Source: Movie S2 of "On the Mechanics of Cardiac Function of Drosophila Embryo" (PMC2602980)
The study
The authors film the beating heart of living Drosophila embryos with a high-speed line-scanning confocal microscope and analyse how the simple tubular heart moves as it pumps. The heart is two rows of cardiac cells; the wider posterior part is the heart proper and the narrower anterior part is the aorta.

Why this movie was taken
Another line marks only cardiac nuclei, so this one was used to look at the ostia cells, three sets of distinctively shaped cells in the heart proper suspected to let body fluid in. The embryo is normal (not a pumping mutant), DMef2::Gal4;Twist::Gal4;UAS::actinGFP; green is GFP-tagged actin. Single panel, imaged at 25°C with a wide pinhole collecting the depth of the heart without a z-series. Six white arrows in the first frame mark the ostia; they are absent from the last frame. "Cv1" labels the aortic valve region, where heart proper meets aorta. Frames are 33 ms apart, about 8.25 s in all. Scale bar 20 µm.

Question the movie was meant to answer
How do the ostia cells and the Cv1 region behave while the heart beats, and how does their timing relate to movements of the heart wall?

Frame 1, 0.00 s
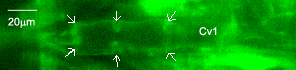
The embryonic heart is a muscular tube made of two facing rows of cardiac cells enclosing a lumen. The wide heart proper lies posterior to Cv1, and the narrower aorta continues anterior to it. In fly hearts generally, actomyosin contraction of the wall pushes hemolymph forward, and relaxation lets the chamber refill through the ostia [PMC11925464]. Ostia are thought to close during contraction. At Cv1 larvae have a two-celled valve, but valve cells are reported not to have differentiated in the embryo [PMC13156796], so any control of outflow here would have to come from ordinary cardiac cells. The movie tests whether these cells move with timing that fits those roles.

Actin-GFP is driven throughout the mesoderm, so it outlines the cardiac walls but also fills neighbouring tissue, probably body-wall muscle, whose intense signal partly obscures Cv1. The heart proper currently looks distended: its thin walls stand roughly 20 µm apart around a dark lumen, consistent with a relaxed, filled phase, though one frame cannot establish the phase. Three pairs of ostia cells project inward from opposite walls. The middle pair forms short flaps with a clear gap between them, the posterior pair reaches further and nearly spans the lumen, and the pair nearest Cv1 is fainter. At Cv1, diffuse actin signal leaves the lumen's outline unclear, so whether the outlet is open or closed cannot be judged yet.

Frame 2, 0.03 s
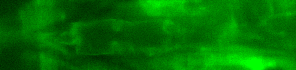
The heart stays distended over these 33 ms, with no resolvable wall stroke. The two walls are still a little over 20 µm apart and the lumen is open, so the cardiac cells are probably still relaxed, or in a slow part of the cycle. The ostia cells hold their positions as well: the middle pair remains separated flaps, and the posterior pair still nearly bridges the lumen. So far there is no opening or closing to compare with wall motion.

Without the arrows, one cell of the pair nearest Cv1 shows as a rounded knob bulging from the wall into the lumen, as distinct as the middle flaps, so my earlier "fainter" fits only its partner on the opposite wall.

Actin-GFP looks dimmer around Cv1, but the neighbouring bright tissue dims too, and actin would not be lost this fast. This is more likely an exposure or display difference than valve movement, and the state of Cv1 remains unresolved.

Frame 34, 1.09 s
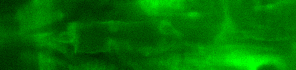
The heart proper now shows its beat: over this second its wall narrows, refills, narrows again and is nearly refilled at the end. The upper wall bows inward around 0.2-0.4 s, by 2-3 µm, recovers by about 0.7 s, bows again near 0.9 s and is almost back out at 1.09 s. This supports the earlier reading of 0.03 s as relaxed. The two contractions start at about 0.21 and 0.83 s, a cycle of roughly 0.6 s, with a long pause in relaxation.

The ostia cells change in step. As the wall narrows, the middle flaps look more compact and intense, probably because actomyosin shortening bunches their actin, although some focus change is possible; their gap never visibly seals. The posterior pair is pulled about 3 µm posteriorly in each contraction and swings back anteriorly in relaxation. The pair nearest Cv1 does the reverse: it shifts anteriorly in contraction and forms an upright strand, then its distinct cell rounds out and trails toward Cv1, as now.

Tissue at Cv1 drifts 3-4 µm posteriorly with the ostia, so the body is moving. On top of that drift it moves about 1 µm anteriorly in each contraction, more than the neighbouring muscle, and the lumen just posterior to it darkens. The heart is probably widening its outlet as it squeezes, though such small shifts could also be tugging.

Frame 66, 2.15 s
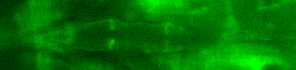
The heart proper now beats steadily and faster, with its wall drawn in at about 1.40, 1.78 and 2.15 s and relaxed around 1.62 and 1.98 s. Contractions begin at about 1.29, 1.70 and 2.08 s, so the cycle has shortened from roughly 0.6 s in the first beat to about 0.4 s, mainly through a briefer relaxed pause. The wall bends in most between ostia and stays tented at the middle pair, whose cells probably stiffen or anchor it.

The ostia pairs change with the beat, but not alike. In each contraction the middle flaps become compact and intense without sealing their gap, and the pair nearest Cv1 shifts about 2 µm anteriorly and stands upright, its distinct cell rounding out again in relaxation. The posterior pair does the opposite: it reaches across the lumen when the wall is distended, then shortens and pulls back by 3-4 µm during contraction. Closure during contraction therefore cannot be inferred for all three pairs, and focus shifts may contribute.

Tissue at Cv1 oscillates by about 1 µm, moving anteriorly in contraction and back in relaxation, while nearby muscle moves only about a third as far. The lumen leading to it darkens in each contraction as the chamber behind narrows, which suits an outlet being filled, although tugging by the heart would also move this tissue.

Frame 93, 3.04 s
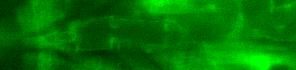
The heart proper keeps a regular beat and ends refilled. Its wall is drawn in at 2.15, about 2.5 and 2.90 s and distended at 2.31, 2.74 and 3.04 s, so the cycle stays near 0.35-0.4 s.

Each ostia pair repeats its own pattern. The middle flaps thicken and brighten in contraction, closest at 2.57 s, then become paler and more widely separated as the wall relaxes. Their gap narrows to about 5 µm but never visibly seals. The posterior pair swings slightly anteriorly in each relaxation, with a foot appearing at the opposite wall, then withdraws in contraction. Repetition makes this a real phase-linked movement, probably the cells being stretched as the lumen refills, though they may also rotate into view. Fluid entry itself is not visible.

Cv1 tissue creeps about 7 µm anteriorly through both phases while the middle ostia shift only 1-2 µm. Nearby tissue moves too, so slow body-wall movement is the likely cause. Beneath that drift the beat-linked movement of just under 1 µm persists, anterior in contraction, and the lumen entering Cv1 still darkens in each contraction. The heart and its outlet therefore keep changing together even while the body shifts around them.

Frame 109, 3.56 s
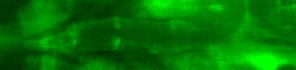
The heart proper completes another regular beat and is just starting to contract again at 3.56 s. Its wall bends in between the middle and posterior ostia at about 3.20-3.30 s, relaxes by 3.40-3.50 s and begins to draw in at about 3.54 s, so the cycle remains near 0.35 s. The middle flaps are compact and intense in both contractions and paler in relaxation, with an open gap throughout.

The posterior pair keeps its rule. At 3.20-3.33 s, in contraction, the cells sit as separate bright lobes short of the opposite wall. From 3.37 to 3.50 s, in relaxation, they move anteriorly and a thin foot spans the remaining lumen. By 3.53 s, within one frame, the foot is gone and the inner lobe is compact again. Stretch by refilling fits this, although rotation into focus could add to it.

Near Cv1, the distinct ostia cell carries a tail that trails toward the outlet. In relaxation its root slips posteriorly and the tail droops into the lumen around a darker interior, with a fainter partner slanting up from the opposite wall. At 3.53-3.56 s the tail lies flatter against the wall and the lumen beside it clears. Flow or wall movement might push it aside, as a forward-opening flap would be. Cv1 tissue creeps about 4 µm further anteriorly, continuing the earlier drift.

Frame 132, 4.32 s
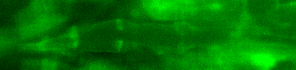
The heart proper keeps its pace through two more cycles. Its wall is drawn in at 3.70, about 3.96-4.06 and 4.32 s, and relaxed near 3.83 and 4.19 s, so the cycle is still about 0.35 s, probably set by steady pacemaker activity.

The posterior ostia cells again stretch in relaxation: at 3.83 s they reach the opposite wall with a distinct foot, which withdraws by 3.96 s and returns only faintly at 4.19 s. This supports stretching by the refilling chamber, although focus still affects how much shows. In the last two contractions they form a thick, nearly continuous band. The middle flaps pale in relaxation and brighten in contraction, never sealing.

The distinct cell nearest Cv1 repeats its own swing. At 3.83 and 4.19 s its root sits about 2 µm further posteriorly and its tail droops anteriorly into the lumen, while in contraction the root moves toward Cv1 and the tail flattens toward the wall. The middle and anterior ostia have drifted a few micrometres toward Cv1, where the tissue barely moves overall. The lumen at Cv1 darkens in each contraction, about when the posterior chamber starts to narrow, as it would if squeezed fluid widened the outlet.

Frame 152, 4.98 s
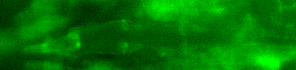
The heart proper runs through nearly two more beats and is starting another. Its wall is drawn in at 4.32-4.42 and 4.65-4.75 s and relaxed near 4.55 and 4.88 s, keeping the cycle near 0.35 s. The middle flaps pale and the posterior pair extends a faint foot in both relaxations, as before.

At 4.98 s the ostia lead the wall: the middle flaps and posterior lobes are already compact, and the pair nearest Cv1 forms an upright strand across the lumen, while the wall anterior to the middle pair is barely drawn in. The same order holds at the preceding onsets for the posterior pair and the pair nearest Cv1, which change about one frame, 30-50 ms, before the wall is halfway through its inward stroke. Probably these cells shorten early in contraction, as an inlet valve would need to, or the first rise in pressure moves them.

They also recover first. The distinct cell nearest Cv1 balloons anteriorly at 4.42 s while the wall is still drawn in, because it relaxes some 50 ms before the wall does. Cv1, the ostia and nearby muscle all shift anteriorly after about 4.65 s, so this drift is body movement. The Cv1 lumen nevertheless darkens with each contraction, starting about when the ostia change.

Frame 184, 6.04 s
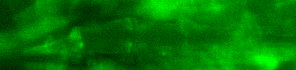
The heart proper beats through three more cycles, the ostia becoming compact at about 5.35, 5.68 and 6.04 s, so the pace holds near 0.35 s. The posterior pair switches shape most clearly. At each compact phase, as the wall starts to draw in, one cell gathers actin into an intense inner tip. At 5.15, 5.51 and 5.87 s that tip disperses and the cells spread, with a thin foot reaching toward the opposite wall. Shortening probably concentrates the actin and refilling stretches it out, though rotation through the focus could contribute.

The pair nearest Cv1 stands upright in the same compact phases, and its distinct cell extends anteriorly in the intervening relaxations, when its tail arches across the lumen. The middle flaps never seal, and by 6.04 s one looks pale and split. The posterior and anterior pairs still change about one frame before the wall is halfway in.

The middle ostia drift 3-4 µm anteriorly while the posterior pair moves only about 1 µm and Cv1 tissue slips slightly posteriorly. The posterior chamber is therefore stretched lengthwise, without any change of pace. The visible wall stroke is only about 1 µm, less than half that of earlier beats, perhaps because the tube has tilted. The lumen entering Cv1 darkens clearly with each contraction.

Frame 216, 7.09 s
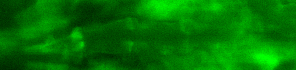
The heart proper completes three more beats at about 0.35 s each, and the ostia alternate between two clear shapes locked to the wall. At 6.20, 6.57 and 6.93 s the heart is relaxed, and the posterior cells spread into a rounded, nearly joined body. At 6.40, 6.73 and 7.09 s it is contracting: the walls both posterior and anterior to the middle pair move inward together, and the posterior cells part into a cap and an intense inner tip with a narrow gap. The anterior wall looks straight then because it has been drawn in level with the neighbouring tissue, not because it has refilled.

Compact ostia cells therefore still belong to contraction. Their actin sharpens within one or two frames at each onset, ahead of the wall's half-stroke, so they probably shorten early or are pushed aside as pressure rises. An inlet valve should shut then, but a gap between the posterior lobes shows only their outline in projection, and the middle flaps still never seal.

The pair nearest Cv1 stands upright in contraction. In relaxation its tail arches inward across the lumen, and the channel to Cv1 looks interrupted; in contraction that channel becomes continuous and dark up to Cv1. This is the clearest sign so far that the outlet opens as the heart squeezes. Cv1 tissue keeps its contrast.

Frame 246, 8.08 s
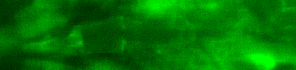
The heart proper keeps beating near 0.35 s, with the posterior ostia cells parted into a cap and an intense inner tip in contraction at 7.09, 7.42 and 7.75 s and spread in relaxation at about 7.29 and 7.62 s. At 7.92 and 8.08 s both cells are spread again. These moments are the beginning and end of one relaxation, so the alternation has not slipped; the pause is only slightly longer than before.

The wall agrees with the ostia. It is drawn in on both sides of the middle pair during 7.39-7.57 and 7.75-7.92 s, then moves out in both places together, further than in the preceding few beats. By 8.05 s the chamber is well refilled. The lumen entering Cv1 follows the opposite course, dark in both contractions and at its brightest by 8.05 s, as expected if the outlet narrows while the chamber fills. Ostia, wall and outlet thus keep a fixed order, although fluid entry and valve closure remain unseen.

The middle flaps end as thin upright strands, still unsealed. After 7.42 s they drift about 4 µm posteriorly while the posterior pair moves little more than 1 µm, so the posterior chamber shortens or tilts, probably with body movement.

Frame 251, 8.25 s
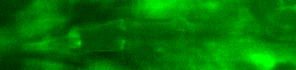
The heart proper snaps into its next beat and holds it. Within 33 ms, between 8.08 and 8.12 s, the spread posterior ostia cells rearrange into a cap and an intense inner tip, then barely change through 8.25 s. That is too fast for new actin assembly to be likely, so existing actin is probably bunched by contraction or turned into focus. The interval since the last onset at 7.75 s is about 0.37 s, so the pace has hardly changed.

The wall follows. The chamber between the posterior and middle ostia narrows by about a tenth or more, most of it between 8.12 and 8.18 s, after the ostia cells have already changed. The wall anterior to the middle pair is drawn inward over the same frames, so both segments contract together within the time resolution here. The lumen entering Cv1 darkens at once, most of the change complete by 8.15 s, which suits fluid being pushed forward into a widening outlet, though the fluid itself is unlabelled.

The middle flaps thicken but leave their gap open. The ostia change early enough to act as inlet valves, but sealing is not seen, so valve action remains unproven.

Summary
The embryonic heart is a contractile tube of two facing rows of cardiac cells. Contraction narrows the lumen and relaxation lets it refill; in fly hearts generally, hemolymph enters through ostia during relaxation [PMC11925464]. At 0.00 s the heart proper is distended, with three pairs of ostia cells projecting inward. The first beat lasts about 0.6 s; the cycle shortens to about 0.4 s by 2 s and then holds near 0.35 s to the end. The wall bends in most between ostia (as at 2.15 s), and the segments on either side of the middle pair contract together.

The ostia cells change shape with every beat. In contraction the middle flaps are thick and intense, the posterior cells gather into a compact cap and inner tip (6.04, 8.25 s), and the anterior pair stands upright. In relaxation the middle flaps pale, the posterior cells spread or reach across with a thin foot (3.40-3.50, 3.83 s), and the anterior pair's tail droops into the lumen toward Cv1. Slow drift, probably body movement, stretches the posterior chamber until about 7.1 s and partly reverses by 8.25 s. Fluid flow is never visible.

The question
The ostia move at the heartbeat rhythm with a consistent phase. The posterior and anterior pairs change about one frame, roughly 30-50 ms, before the wall is halfway through its inward stroke, and in the beats up to 4.6 s they also recover about 50 ms before it. That timing suits inlet valves that shut early in contraction, but the middle gap never visibly seals and fluid entry cannot be seen, so valve action is plausible but unproven.

Cv1 answers in part. The lumen entering it darkens in each contraction, as the chamber behind narrows, and brightens in relaxation. Its tissue also moves about 1 µm anteriorly with each contraction on top of larger body drift. This fits an outlet that opens as the heart squeezes; in the same study's film of cardiac nuclei in a normal embryo, the narrow neck anterior to the heart likewise widens while the heart narrows. The embryo is reported to lack differentiated valve cells [PMC13156796], so distinct leaflets need not be expected. The wide pinhole and movement through focus limit both readings.

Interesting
1. Ostia cells and outlet change before the wall. The lead of about one frame recurs in early, middle and late beats. The cells may be activated first, or may be thin enough to respond to the first rise in pressure. Confidence in the order is moderate, because the lead is close to the frame time and the wide pinhole blurs depth; faster line scans with calcium imaging of ostia and wall cells would separate the causes.

2. The anterior pair may work as an outlet flap. Its tail droops across the lumen in relaxation and flattens aside at contraction (3.53-3.56, 6.9-7.1 s), when the channel to Cv1 becomes continuous. Confidence is low to moderate, since cells at other depths could overlap in projection; fluid tracers and volumetric imaging would test it.

3. The heart keeps pace while stretched. Averaged over a beat, posterior-to-middle ostia spacing grows from about 27 µm at the start to 35 µm near 7.1 s, then falls to about 32 µm, while the cycle stays near 0.35 s from 2.5 s onward. The pacemaker may tolerate axial stretch. Confidence is moderate, because cell swing and tilt affect spacing; tracking nuclei while blocking body-wall contraction would test it.

